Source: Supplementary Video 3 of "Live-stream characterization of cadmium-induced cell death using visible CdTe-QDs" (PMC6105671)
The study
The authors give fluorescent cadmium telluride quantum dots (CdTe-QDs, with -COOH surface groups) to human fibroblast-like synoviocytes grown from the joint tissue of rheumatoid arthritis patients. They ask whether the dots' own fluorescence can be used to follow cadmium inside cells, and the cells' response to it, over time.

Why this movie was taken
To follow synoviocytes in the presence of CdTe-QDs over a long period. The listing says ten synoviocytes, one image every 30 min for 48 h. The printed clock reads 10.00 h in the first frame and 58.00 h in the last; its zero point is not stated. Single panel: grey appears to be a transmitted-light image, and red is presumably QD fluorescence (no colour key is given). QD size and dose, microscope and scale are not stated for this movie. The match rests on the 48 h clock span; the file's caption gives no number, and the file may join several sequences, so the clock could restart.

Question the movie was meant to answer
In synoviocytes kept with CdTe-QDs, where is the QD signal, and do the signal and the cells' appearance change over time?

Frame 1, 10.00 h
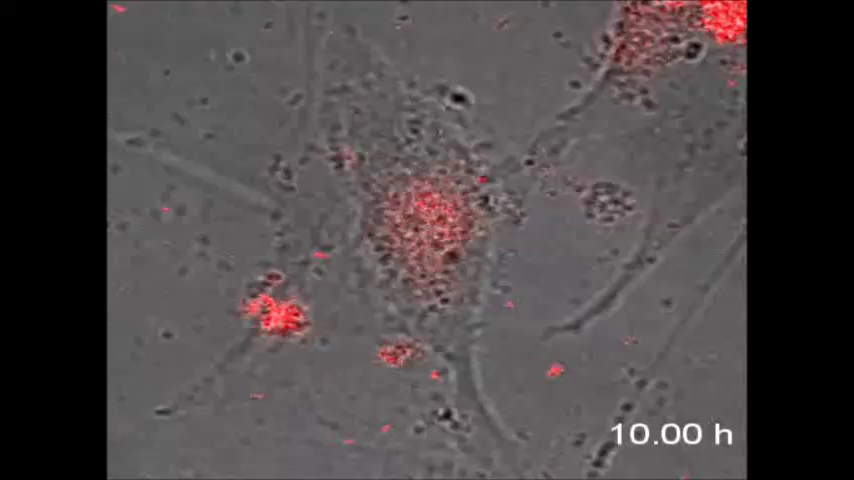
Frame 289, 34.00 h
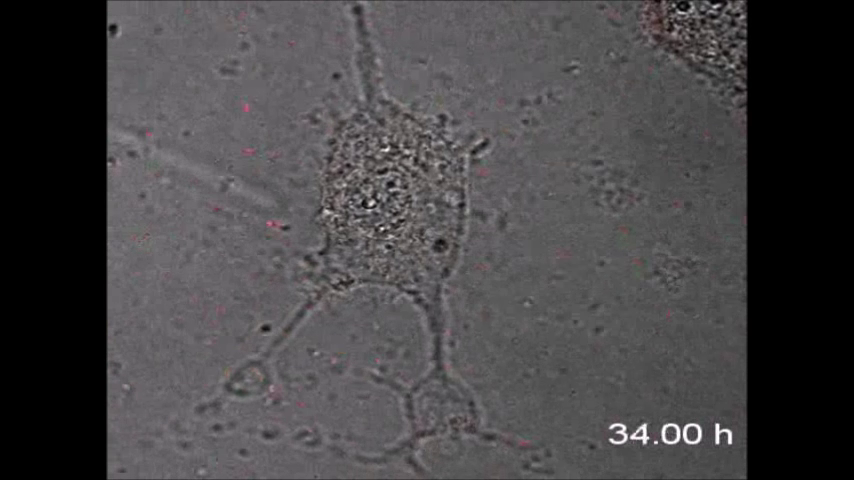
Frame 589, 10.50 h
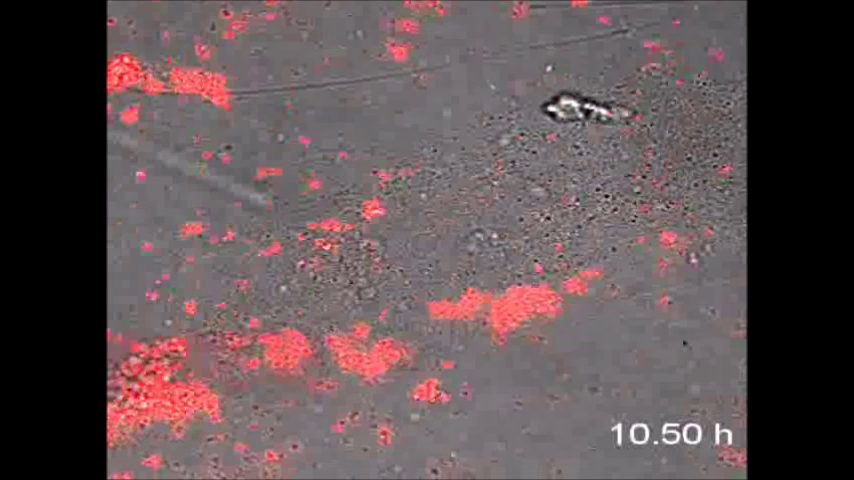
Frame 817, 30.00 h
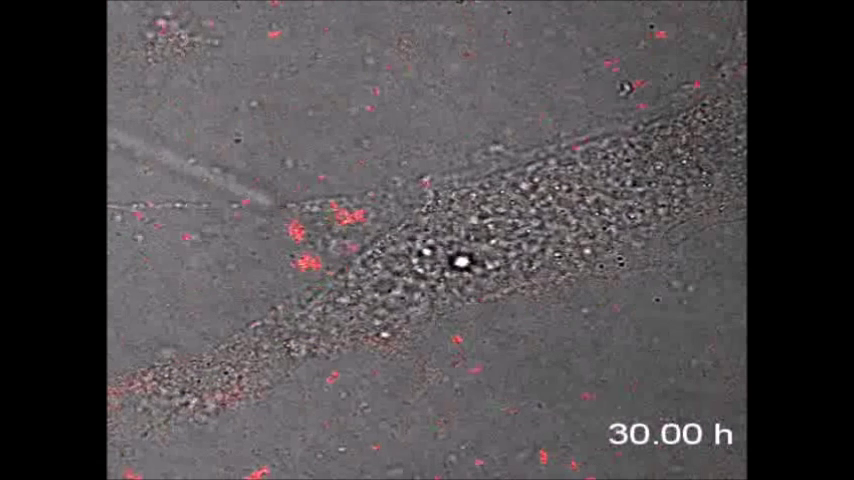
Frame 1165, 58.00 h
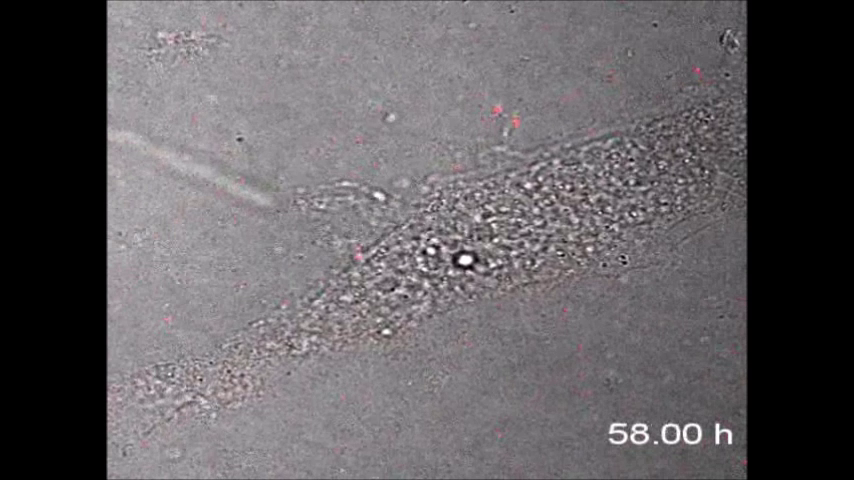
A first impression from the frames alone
Ten cells fail in one narrow time window but end as three kinds of corpse. Seen: cells spread or elongated at 10-12 h all collapse, balloon or arrest by about 20.5 h. Cells 1, 2, 6 and 7 end contracted, 3, 4 and 8 pass through a sac, and 5, 9 and 10 stop while spread. Known: necrosis-like outcomes depend on ATP, membrane integrity, adhesion and contractility. Inference: a shared dish-wide trigger (dose, medium, light or released cadmium) sets the time, while each cell's mechanics set the shape. All fields share a brightness step at 28-29 h, so they may come from one dish and not be independent replicates.

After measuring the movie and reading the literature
Ten cadmium-dosed cells fall still over ten hours
Ten of ten joint cells filmed with cadmium dots change and then stop moving for good, at times spread over about ten hours that overlap the paper's own population death curve, but their final shapes do not form three clean types.

No dot-free film, second dish or viability marker exists here, so cause and death are inferred; what is seen is shape change followed by permanent stillness.

The film joins ten fields of human joint fibroblasts kept with cadmium telluride dots, each replayed from 10 to 58 h. The first reader said all ten fail in one narrow window and end as three kinds of corpse.

The arrests are real in ten of ten cells. Inside each cell the transmitted image changes strongly at first, then settles to a flat baseline for a day or more. Stillness begins between 13.5 and 23.5 h, median 18.25 h, and hardly depends on the threshold. 'Narrow' is too strong: eight of ten are still by 20.5 h, the spread is ten hours, and the film starts when cell 10 is already compact.

The three kinds are weaker. Cells 3, 4 and 8 look like smooth sacs that later shrink, but by outline area only cell 3 swells clearly, cell 8 probably, and cell 4 hardly. Cell 7, listed as contracted, also has a sac-like rim; cell 1 bulges; cell 2, listed as contracted, ends long and spread; cells 9 and 10, listed as spread, are compact. Only cells 2 and 5 clearly stop while spread. Several shapes may be stages of one path.

That the ten fields are one run is well supported: brightness histories correlate at 0.92 or more, all ten step down at 27.5-29.5 h, and all carry the same fixed streak. They are not independent replicates. The step follows stillness in all ten, so it is not the trigger.

The likeliest common cause is the cadmium dose. The paper's impedance curves for three dot sizes fall from about 10 to 25 h, while untreated and carbon-dot wells stay level. Impedance needs no microscope light, which argues against light as main cause without excluding it in this film. Red signal per cell did not predict timing, a weak test that gives no support to dose per cell. The paper gives similar timing in words, and its stills show spread, elongated and round treated cells. Spread of single-cell death times under one nanoparticle dose is known (PMC5003484).

That cell mechanics choose the shape is untested. The swelling, clear in one cell, sits awkwardly beside the paper's 'no necrosis', but a flat outline proves neither volume gain nor rupture. This is the paper's population result seen cell by cell, in one run, with untidy end shapes.

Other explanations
1) Light damage, alone or sensitised by the dots. For: imaging every 30 min, red falls over the same hours in and outside cells. Against: similar timing in unilluminated impedance wells. Main cause about 0.12; added stress about 0.3. Not excluded by the movie itself.
2) Medium, temperature or evaporation failure in the run. For: one run with shared brightness drift. Against: the visible step follows stillness in 10 of 10, and failures spread over 10 h. About 0.08.
3) Editing or selection: cells may have been chosen because they die, and the clip begins at 10 h, so earlier deaths are unseen. For: cell 10 is compact at the start. Makes the window look tighter; contributes with about 0.5, but does not create the changes.
4) Dot load per cell sets the time. Came out without support: Spearman 0.10, p=0.78 for red in the cell box at 11 h; 0.18, p=0.63 for red outside. Weak test: n=10, saturated display, cell box includes outside clumps.
5) The shape types are stages of one path, not separate fates. For: cells 4, 6 and 7 show two stages. Against: cells 2 and 5 never round. About 0.5.
6) The sacs are focus change. Not measured separately. Against by eye: the outlines change and stay changed while other things in the field stay sharp. For: cell 4's area hardly rises. About 0.1.

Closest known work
Nearest: PMC6105671 (source, opened): same cells and agent; population timing and varied shapes in stills. Left as new: only the ten per-cell times and the remark that cells 3 and 8 (cell 4 by eye) swell before shrinking.
PMC5003484 (opened, passages): nanoparticle death in single-cell arrays; dose-dependent log-normal spread of onset times, and a shift from apoptotic to necrotic death; same idea, differs in polystyrene particles, markers, thousands of cells.
PMC4805700 (opened, passages): cadmium in endothelial cells, mixed apoptosis and necrosis signals; other cell type, no per-cell film in the passages read.
PMC8907209 (opened, passages): RA and PVNS synoviocytes with cadmium, rounding and floating from 24 h; fixed time points.
PMC2856518 (opened, passages): CdTe dots on PC12 cells, rounded floating cells at the high dose at 72 h; end points.
PMC6345847 (not opened, abstract only): event-time correlations in single-cell nanoparticle death.

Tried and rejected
The 28-29 h brightness step as trigger (after stillness in 10 of 10). Dot load as predictor of time (no correlation, weak test). A clean three-class split (cells 1, 2, 6, 7, 9, 10 fit poorly). Swelling by area in cell 4 (not shown). Outlines for cells 2 and 5 not attempted because they run out of the field; those for 1, 7 and 10 are too rough. Literature searches found no per-cell shape sorting for CdTe-treated synoviocytes, but they cover titles and abstracts only.

